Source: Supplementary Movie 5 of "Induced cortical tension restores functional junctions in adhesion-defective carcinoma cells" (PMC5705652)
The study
The authors work with human colon carcinoma lines, such as HT29, whose cells associate loosely and do not organise normal apical junctions. They treat the cells with drugs that depolymerise microtubules, deplete chosen proteins with siRNA, and examine the actin cytoskeleton and the cell-cell contacts.

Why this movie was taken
It is the depletion counterpart of a movie of control HT29 cells. αE-catenin, the protein through which the cadherin adhesion complex associates with actin, has been depleted by siRNA. The cells express Lifeact-EGFP (shown in white on black), which labels F-actin. Yellow asterisks mark neighbouring cells, which are not visible in this channel. Nocodazole (10 µM), a microtubule-polymerisation inhibitor, is added after imaging begins; the label "+ Nocodazole" in the frame indicates this. Single panel, live spinning-disc confocal imaging focused on the apical part of the cell, one frame every 2 min for 64 min. No scale bar is shown in the frames.

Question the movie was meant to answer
How do F-actin and the cell's outline behave before and after nocodazole when αE-catenin is depleted?

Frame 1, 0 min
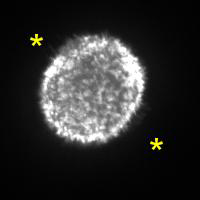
This HT29 colon carcinoma cell has lost most of the linkage that would normally tie its actin to its neighbours. In epithelia generally, E-cadherin on adjoining cells binds across the contact, and β-catenin and αE-catenin couple it to F-actin. Actomyosin tension can then pass from cell to cell and organise a belt around the apex. With αE-catenin depleted by siRNA, cadherin may still reach the surface but should grip actin poorly.

The experiment will add nocodazole. In other cells, losing microtubules releases GEF-H1, which activates RhoA and, through ROCK, myosin II. The test is what the cortex does with any such contractility when it is poorly anchored at junctions.

The drug label is absent, so this is the untreated state. The cell is nearly circular, as expected if cortical tension rounds it with little pull from neighbours. Lifeact shows F-actin as a thick, uneven cortical rim, densest along one flank, with no straight edge or continuous cable on the sides facing the marked neighbours. Fine spikes fringe the margin, and puncta and short ridges cover the apical face, probably microvilli or small folds seen end-on. One frame cannot show how dynamic they are.

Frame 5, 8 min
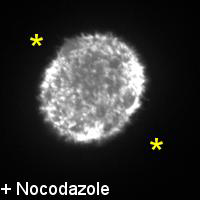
The cortex is remodelling quickly, but the cell has not yet contracted or changed shape. Apical puncta and ridges rearrange between successive 2-min frames, so this F-actin turns over within minutes, probably in microvilli or small folds.

The rim stays dense on the right flank and at the lower margin but loses density along the lower-left margin, so it now stands out less from the apical face than at the start. An actin-sparse patch near the centre of the apical face, clear at 4 and 6 min, is filling in again. It was there before the nocodazole label appeared at 6 min, so this remodelling is at least partly the cell's own behaviour. The smooth, actin-poor bulge beside the upper neighbour also predates the drug, and may be a bleb or a thin protrusion.

From 6 min, an actin-poor pocket opens just inside the rim on the side facing the lower neighbour, bounded outside by a dense arc. It could be a vacuole, a membrane fold or a local gap in the cortex. With only about 2 min of labelled exposure, microtubule loss and any RhoA activation may be just starting, and no straightened or pulled edge has formed.

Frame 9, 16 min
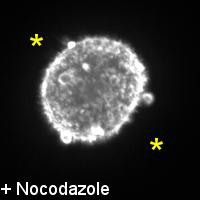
The cell has started to bleb, about 8 min after the nocodazole label appeared, which fits rising cortical contractility. First the cortex tidies: by 12 min the rim is smoother and more continuous, and the pocket near the lower neighbour has filled in, so it was a transient structure. By 14 min the first blebs stand on the two neighbour-facing sides: a rounded one beside the upper neighbour, where the actin-poor bulge lay, and a smaller one facing the lower neighbour. By 16 min a compact, F-actin-dense knob replaces the upper one and the lower one has largely gone, so both have probably retracted.

New blebs with F-actin shells now project from the right and lower-left margins, and a ring and a bright knob on the apical face are probably others seen from above. In blebbing cells generally, myosin-driven pressure lifts membrane off weak cortex, then actin reassembles beneath it and pulls it back.

The cell body stays round and similar in size, with no edge drawn toward either neighbour. Tension is probably being spent within its own cortex; neither myosin nor microtubules are visible here.

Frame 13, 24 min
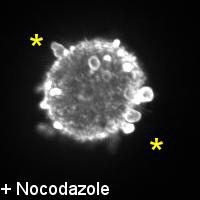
The cell now blebs continuously around its whole margin and over its apical face, 18 min after the nocodazole label appeared, so cortical contractility is probably sustained. Individual blebs pass through a cycle: a faint-shelled bleb on the lower margin at 20 min is a dense knob at 22 min, and the larger one beside the lower neighbour at 22 min has shrunk to a compact, F-actin-rich knob by 24 min. Actin evidently reassembles under the lifted membrane and retraction follows within minutes, which argues against terminal apoptotic blebbing. With 2-min sampling, many cycles are missed.

The right flank blebs in every frame, perhaps because its cortex is weak or poorly attached to the membrane there. Yet between blebs the cortical rim remains continuous, no thinner than before and about twice as dense as the apical face. Blebbing has therefore begun without visible loss of the belt of cortex as a whole. The apical ridges have faded relative to that rim; whether their actin goes into bleb shells is a guess, since brightness is rescaled from frame to frame.

The body stays round and has narrowed only slightly, which a focus shift could explain. Blebs form on sides facing neighbours and elsewhere alike, with no straight, tensed edge.

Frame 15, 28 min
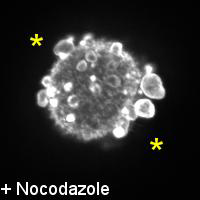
The cell is blebbing more vigorously, and its largest blebs now reach about a quarter of its diameter, so pressure is probably higher or the membrane is tearing off weakened cortex over wider areas. The right flank shows the step missing so far: at 26 min a dim, smooth bleb with no clear F-actin shell stands there, and by 28 min a thick-shelled bleb occupies the same place. This is probably one bleb acquiring a new cortex within 2 min, although the dim one could be partly out of focus. Beside the lower neighbour, a shelled bleb condenses to a dense knob over the same interval, as in retraction.

Beside the upper neighbour, a small bleb gives way to a knob, then a larger bleb with dense F-actin at its base. Repeated blebbing there suggests locally weak cortex or membrane attachment. The left margin blebs again too.

The body remains round, and its fuzzy rim forms no taut cable toward either neighbour, consistent with force that is poorly transmitted to junctions. Faint, short F-actin spikes do project in parallel from the margin facing the lower neighbour between the blebs, so a little attachment may persist there.

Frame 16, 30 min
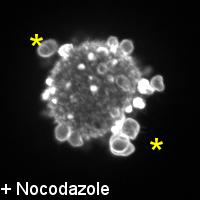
The blebs' new cortices are now contracting: shelled blebs have collapsed into F-actin-dense knobs within 2 min, while fresh ones inflate elsewhere. Both large blebs on the right flank became compact knobs, the left-margin blebs condensed likewise, and two apical rings were replaced by bright spots in the same places, supporting the view that these rings are blebs seen from above.

Some retracting blebs seem to seed others. Beyond the dense knobs beside the upper neighbour and on the right flank sit thin-shelled blebs, further from the body. Contraction of a bleb's shell probably squeezes cytoplasm out through a weak spot in it, though separate blebs overlapping is possible. Beside the lower neighbour, a cluster with dense F-actin at its base, including nested shells, replaces the single knob. Two thin-shelled blebs also arise on the lower-left margin, which has blebbed on and off since 16 min.

The body stays round and similar in size, so contraction is still remodelling the cell's own surface, with no taut edge toward either neighbour.

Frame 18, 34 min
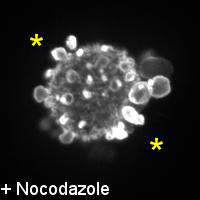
The cell is still cycling through blebs, and actin assembly and contraction are completed bleb by bleb rather than in step. Near the lower neighbour, the shelled cluster had condensed into a dense F-actin mass by 32 min. Just above it, where a knob had been, stood a large two-lobed bleb with a thick shell. By 34 min that bleb had probably become the compact, F-actin-packed body with a small side lobe, so its shell contracted within 2 min.

On the right flank, two knobs give way to a chain of two shelled blebs, again suggesting reuse of a weak site. Above them a smooth, actin-poor bleb now spans about a third of the cell's diameter, probably newly inflated. An isolated shelled ring near there at 32 min was gone by 34 min; its connection may have lain out of plane, so shedding is not established.

The left margin blebs afresh, while the body stays round without a taut edge toward either neighbour.

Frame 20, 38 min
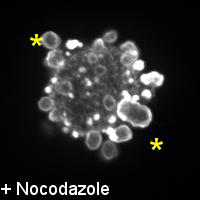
The cell appears to complete a bleb cycle on its right flank over these frames, the clearest sequence so far. The large actin-poor bleb of 34 min carries a thick F-actin shell at 36 min, and by 38 min a crumpled, F-actin-packed mass lies at its body-facing, lower side. This is probably one bleb gaining a cortex and then collapsing, each step within 2 min, through myosin II contraction. A dim haze already stood there at 32 min, so the cycle may have taken up to 6 min. A smaller shelled bleb adjoined it at 36 min, and in other cells blebs expand in 10–30 s and retract in 1–2 min (PMC4632591), so different blebs could have taken turns.

Beside the lower neighbour, the compact body shrinks further by 36 min, with a faint haze just outside it that may be a new bleb before its actin arrives. By 38 min a thick-shelled bleb about a third of the body's width stands there, so retracted sites do not stay sealed. Thin-shelled blebs also appear on the lower margin and beside the upper neighbour.

The body's own rim is now uneven and hard to trace between blebs, suggesting that its cortex is disrupted. No taut edge has formed toward either neighbour.

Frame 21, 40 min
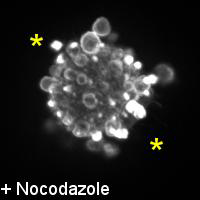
Blebs of very different sizes retract over this interval, so cortical contraction still works all around the cell 34 min after the nocodazole label appeared. Beside the lower neighbour, the large shelled bleb collapses within 2 min into a solid F-actin mass nearer the body. Smaller shelled blebs beside the upper neighbour and on the left and lower margins are likewise replaced by knobs. Their similar fate suggests that a shell, once assembled, recruits enough myosin II to close it, though myosin is not visible here.

Inflation continues elsewhere. Two thin-shelled blebs, one beyond the other, now project from the upper margin, and a dim, smooth bleb lies beyond the compacting mass on the right flank, again consistent with retraction seeding a new bleb.

Outside the collapsed mass, faint, thin F-actin streaks reach toward the lower neighbour, the longest over about an eighth of the body's width. They are probably spikes or retraction fibres and may mark a residual attachment that the bleb had hidden. The body is by now roughly 15% narrower than at the start at right angles to the line between the neighbours, yet forms no taut edge toward either.

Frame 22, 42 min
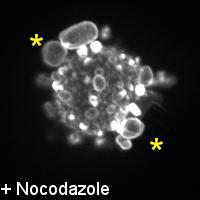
The cell is re-inflating blebs at sites whose cortex had just contracted, so actin-rich knobs do not seal the surface. Where F-actin-dense knobs stood beside the upper neighbour, a smooth bleb with only a faint shell has swollen. Next to it, an elongated bleb over a third of the body's width replaces the two thin-shelled blebs. Two dense knobs at its base suggest that those blebs collapsed and cytoplasm burst out beyond them, although enlargement or merging of the originals is possible.

Near the lower neighbour, a thick-shelled bleb and a smaller lobed one replace a dense mass, while the adjacent mass shrinks. On the apical face, a ring has probably tightened to a thick shell around a tiny lumen, a bleb caught mid-collapse.

The faint F-actin streaks facing the lower neighbour persist beside these blebs, with a dim sheet of signal at their base. They are probably spikes of the cell margin that remain attached while blebs come and go around them. They are sparse and dim, and neither neighbour-facing side shows a taut edge.

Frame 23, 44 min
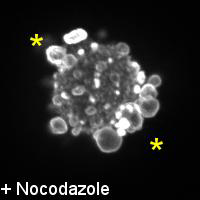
The cell's upper blebs have now grown a contractile cortex and are pulling in, while pressure is relieved through new blebs elsewhere. The elongated bleb shrinks within 2 min to an F-actin-packed body about 60% as long and wide, keeping its shape. That suggests its shell contracted fairly evenly as a single compartment, probably through myosin II. It stands off from the rim with only dim signal between, so its neck may lie out of plane; shedding is not established. The faint-shelled bleb beside the upper neighbour has gained a thick, wrinkled shell and shrunk, catching an earlier stage of the same process, and the older knobs nearby have dwindled, probably as their actin disassembles or is reabsorbed.

Meanwhile, a large thin-shelled bleb rises on the lower margin, a chain of three on the right flank, and a broad one around dense masses near the lower neighbour. On the apical face, the central ring has probably condensed into a bright spot. The body stays round, without a taut edge toward either neighbour.

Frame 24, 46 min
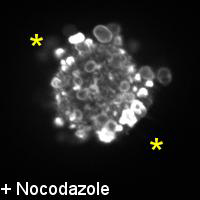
The cell is pulling in most of the blebs it had at 44 min, each within one 2-min interval, so contractility is still strong 40 min after the nocodazole label appeared. The large lower-margin bleb, over a quarter of the body's width, has collapsed into a crumpled F-actin mass against the rim. The broad bleb near the lower neighbour and the right-flank chain give way to dense masses, one still enclosing a tiny lumen. The wrinkled bleb beside the upper neighbour and the lower-left one are reduced to knobs.

The elongated upper body has shrunk further and edged slightly toward the rim, with a faint-shelled structure between them. This suggests it is retracting while attached, and makes shedding less likely. A dim, smooth bulge now lies on its outer side, probably a new bleb with little actin.

Pressure is probably finding other outlets too: a thin-shelled bleb stands at the top margin where there was only faint haze, and two more appear beyond the right-flank knobs. With the blebs there drawn in, the margin facing the lower neighbour shows only a dim border with a few short F-actin spikes, not a taut cable.

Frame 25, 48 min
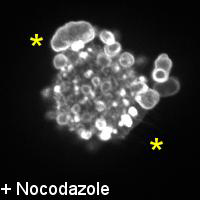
The cell now carries its largest bleb so far, beside the upper neighbour, spanning nearly half the body's width and bearing a continuous F-actin shell. It covers the place where a dim, smooth bulge lay beyond the elongated body at 46 min, so inflation had probably begun by then, and most of the swelling and shell assembly followed within 2 min. A dense knob at the new bleb's base, closer to the rim, is probably the retracting elongated body, which supports attachment and reuse of a weak site.

The thin-shelled bleb at the top margin has thickened its shell and shrunk, with another beneath it. On the right flank, the outermost bleb has probably tightened into a thick ring, while a lobed shelled bleb and a dim, smooth one adjoin it. This fits contraction pushing cytoplasm into fresh blebs.

Near the lower neighbour, the dense masses dwindle, probably as actin disassembles. Outside them, the dim, nearly straight margin is clearer and bears several faint, parallel F-actin spikes pointing toward that neighbour. This is probably a lower cell edge that is still attached, to the neighbour or the substrate; it lacks the dense F-actin of a tensed junctional cable.

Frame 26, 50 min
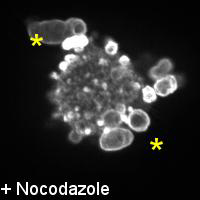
The cell collapses its largest bleb while another stands beyond it, as expected if bleb contraction drives cytoplasm outward. Beside the upper neighbour, the shelled bleb that spanned nearly half the body has given way within 2 min to an F-actin-packed mass about 60% as long, lying at its former base. A long, faint-shelled bleb and a smaller ringed one now project from it, reaching over the neighbour's marked position. Their sparse F-actin suggests recently lifted membrane whose cortex is still assembling, although at this sampling the path of the cytoplasm is inferred.

The rest of the upper and left margin contracts too, with shelled blebs reduced to dense knobs and apical rings to small spots. On the right flank, the dim bleb of 48 min has gained a thick, wrinkled shell and shrunk slightly, so cortex assembly is leading into contraction.

Near the lower neighbour, two large shelled blebs replace the dense masses, one with a knob at its base and an inner shell. They cover much of the straight margin there, but faint F-actin spikes still show beside them, and no tensed edge has developed.

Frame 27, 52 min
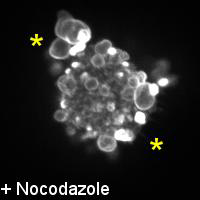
The cell closes its large blebs near the lower neighbour while small blebs open across its apical face, as if contraction returns cytoplasm to the body and pressure finds weak cortex elsewhere. Both shelled blebs there collapse within 2 min into solid F-actin masses. Several thin-shelled rings appear on the apical face and left and upper margins, where mostly spots and knobs stood at 50 min.

On the right flank, the wrinkled shell has contracted to a dense knob and its neighbour has compacted, but the large new shelled bleb lies on their body side. Contracting blebs therefore need not push new ones only outward; cortex nearer the body can also give way.

Beside the upper neighbour, the long faint bleb no longer reaches over the neighbour's marked position. Two better-shelled blebs now flank the shrinking mass, but which came from which is unclear at this sampling. No taut edge forms toward either neighbour.

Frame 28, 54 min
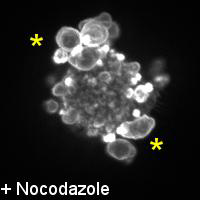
The cell has reversed its 52-min pattern: small apical blebs have mostly closed while large ones open at the margin, so pressure keeps shifting to wherever the cortex is weakest. Most apical rings are gone or reduced to faint spots, and two near the top margin are probably now knobs. On the right flank, the large shelled bleb has contracted within 2 min to a thick-walled, F-actin-dense ring around a small lumen, its neighbours condensing too.

The lower margin shows outward relay: a shelled bleb has become a dense knob, with a larger thin-shelled bleb beyond it. Near the lower neighbour, a shelled bleb extends from the remains of a dense mass. Beside the upper neighbour, the smaller bleb has tightened, while a bleb over a third of the body's width rises on the body side of the old mass and fainter ones appear beyond, supporting failure in both directions.

The angular edge facing the lower neighbour belongs to a bleb's closed shell, not a junctional cable.

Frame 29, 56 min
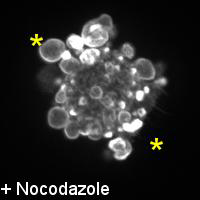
The cell collapses its large marginal blebs while new ones open on the apical face and at other margins, so it has swung back towards its 52-min pattern, 50 min after the nocodazole label appeared. The angular bleb facing the lower neighbour is now a solid F-actin mass nearer the body, and its straight edge vanished with it, confirming that this was bleb cortex and not a junction. Below it, a thin-shelled bleb has thickened and crumpled unevenly, caught partway through contraction.

In the space it leaves, faint F-actin spikes extend toward the lower neighbour from a dim margin, the longest about a sixth of the body's width. They have outlasted many blebs on this side, which suggests a sparse but lasting attachment.

Beside the upper neighbour, the blebs are replaced by dense masses, and a dense knob now has thin-shelled blebs on both its outer and body sides, again suggesting two-way failure of weak cortex. The ringed bleb at the top has kept its size while dense F-actin accumulates within its outline, so not every shell closes in 2 min; that signal could instead be an overlapping bleb. Larger blebs on the right and lower-left margins probably take up the displaced cytoplasm.

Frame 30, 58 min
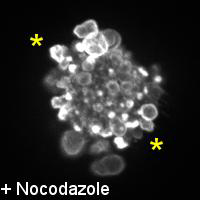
The cell pulls in its blebs on the upper-left, left and right margins while large new ones inflate at the lower margin, so the outlet for pressure has moved again. The blebs flanking the knob beside the upper neighbour have contracted, the outer into a crumpled, thick-walled body and the inner into a smaller remnant. The right-margin bleb is now a dense, elongated knob.

Below the body, two large faint-shelled blebs appear where there was at most haze. The farther one, about a third of the body's width, lies beyond the crumpled bleb that has collapsed into a dense mass nearer the cell, suggesting outward relay. Its neck is not visible, so attachment is uncertain.

The ringed bleb at the top has moved closer to the body but barely shrunk; its wall is now thick and angular, with straight F-actin ridges inside. This probably reflects slow, uneven contraction that buckles the shell, though overlapping blebs remain possible. Apical rings have multiplied, and neither neighbour-facing side forms a taut edge.

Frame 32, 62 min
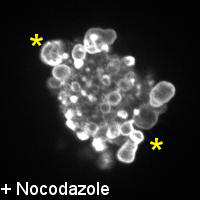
The cell shifts its blebbing from the lower-left side to the right flank, 56 min after the nocodazole label appeared. At 60 min a row of shelled blebs lined the lower-left margin; by 62 min dense F-actin knobs hug the rim there, as expected if the shells contracted together. Over the same 2 min, large blebs rise on the right flank, one faint-shelled and one already with a clear cortex, and an elongated shelled bleb appears near the lower neighbour. Displaced cytoplasm probably feeds them. At 60 min faint F-actin spikes still reached from the right flank toward the lower neighbour; the new blebs largely cover them.

Beside the upper neighbour, the crumpled body condenses to a knob as a large thin-shelled bleb inflates beyond it, then that bleb thickens, wrinkles and shrinks. The far lower bleb is probably the crumpled body nearer the rim at 60 min and the dim remnant at 62 min, favouring retraction over shedding.

At the top, the angular bleb probably collapsed over its ringed neighbour, making overlap likelier there. No taut edge forms toward either neighbour.

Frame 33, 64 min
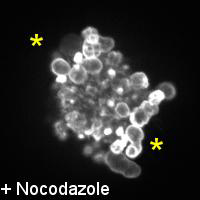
The cell is still blebbing vigorously 58 min after the nocodazole label appeared, with contraction and fresh inflation side by side. On the right flank, the shelled bleb of 62 min is now a dense F-actin mass with a faint-shelled bleb beyond it, while the large faint bleb has gained a thick, scalloped cortex and shrunk. Near the lower neighbour, the elongated bleb has probably collapsed into the dense mass, which joins the body by an F-actin-rich stalk, and a long, faint-shelled bleb extends beyond it. This again fits outward relay from contracting, attached blebs.

Beside the upper neighbour, the wrinkled bleb has gone, probably retracted into a nearby knob, and a dim, almost actin-free bleb swells on its body side.

The body is now about a quarter narrower than at the start at right angles to the line between the neighbours, with no clear shortening along that line, although blebs obscure both facing sides. It forms no taut edge, and only traces of spikes show toward the lower neighbour. Contractility, probably through RhoA and myosin II, is therefore spent mostly on its own surface, consistent with poor αE-catenin coupling, which this cell alone cannot prove.

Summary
With αE-catenin depleted, this cell's cadherins should grip actin poorly. From 0 to 6 min it is nearly round, with a thick, uneven F-actin rim, fine spikes and restless apical puncta; the nocodazole label appears at 6 min. The first blebs stand on the two neighbour-facing sides at 14 min, and blebs surround the cell by 24 min. Contraction and fresh inflation continue to 64 min. Membrane lifts with little F-actin, gains a shell and collapses into an F-actin-dense knob; the clearest sequence, on the right flank at 34–38 min, is probably one bleb. Each step fits within 2 min, and in other cells a whole cycle takes only a few minutes (PMC4632591), so many are missed. Microtubule loss probably raises tension and pressure through GEF-H1, Rho, ROCK and myosin II, the route by which a microtubule-depolymerising drug makes endothelial cells bleb (PMC7339229). The rim stays continuous until about 26 min, then becomes uneven and stands out less from the apical face. The body narrows progressively from about 24 min, by roughly a quarter at right angles to the line between the neighbours, without clearly shortening along it. Volume displaced into blebs or focus drift may contribute.

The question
The movie answers the descriptive question clearly for this one cell. Before the drug, F-actin forms an uneven rim around a nearly circular outline (0–4 min). After it, the outline becomes lobed by blebs, and F-actin moves through shells and knobs (14–64 min; see 30, 44, 52 and 64 min). The straight edge at 54 min was bleb cortex and had collapsed by 56 min. Toward the lower neighbour only sparse, faint F-actin spikes persist between blebs (24–28, 40–42 and 46–60 min).

The paper's control movie differs. That cell starts with straight edges against its neighbours; within about 10 min of nocodazole they give way to a dense fringe of F-actin spikes pointing at the neighbours. The fringe lasts to the end, with only an occasional bleb. In the paper's myosin light chain movie, myosin gathers in foci and rings within minutes of the drug. Together these fit a shared contractile response that αE-catenin normally couples to the contacts and that here is spent mainly on the cell's own surface. One cell per condition cannot prove this, and depletion, microtubule loss and myosin are not shown in this cell.

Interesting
First, a few spikes toward the lower neighbour survive, on the side whose margin has not withdrawn. They may be a weak version of the control's fringe, kept by residual αE-catenin, or simply retraction fibres. I am confident they exist and favour that side, but not of what they are. Imaging E-cadherin and the neighbours' membranes, and cutting single spikes with a laser to see whether they recoil, would test it.

Second, contracting blebs often have new ones on their outer or body side (30, 50, 52 and 56 min). Contraction may drive cytoplasm through weak cortex in both directions. I am moderately sure, since overlap and 2-min sampling confuse lineages. Volumetric imaging every few seconds with a membrane and a cytoplasmic marker would show the flow, and local ablation of a shell should redirect it.

Third, the rim loses contrast and continuity after about 30 min as blebs multiply. Blebs may draw on a limited actin pool and so weaken the cortex further. The change in the rim is fairly clear; transfer of actin to blebs is a guess, because brightness appears rescaled in every frame. Total F-actin and cell volume measured in 3D at fixed exposure, with ROCK or myosin II inhibition and washout, would test it.

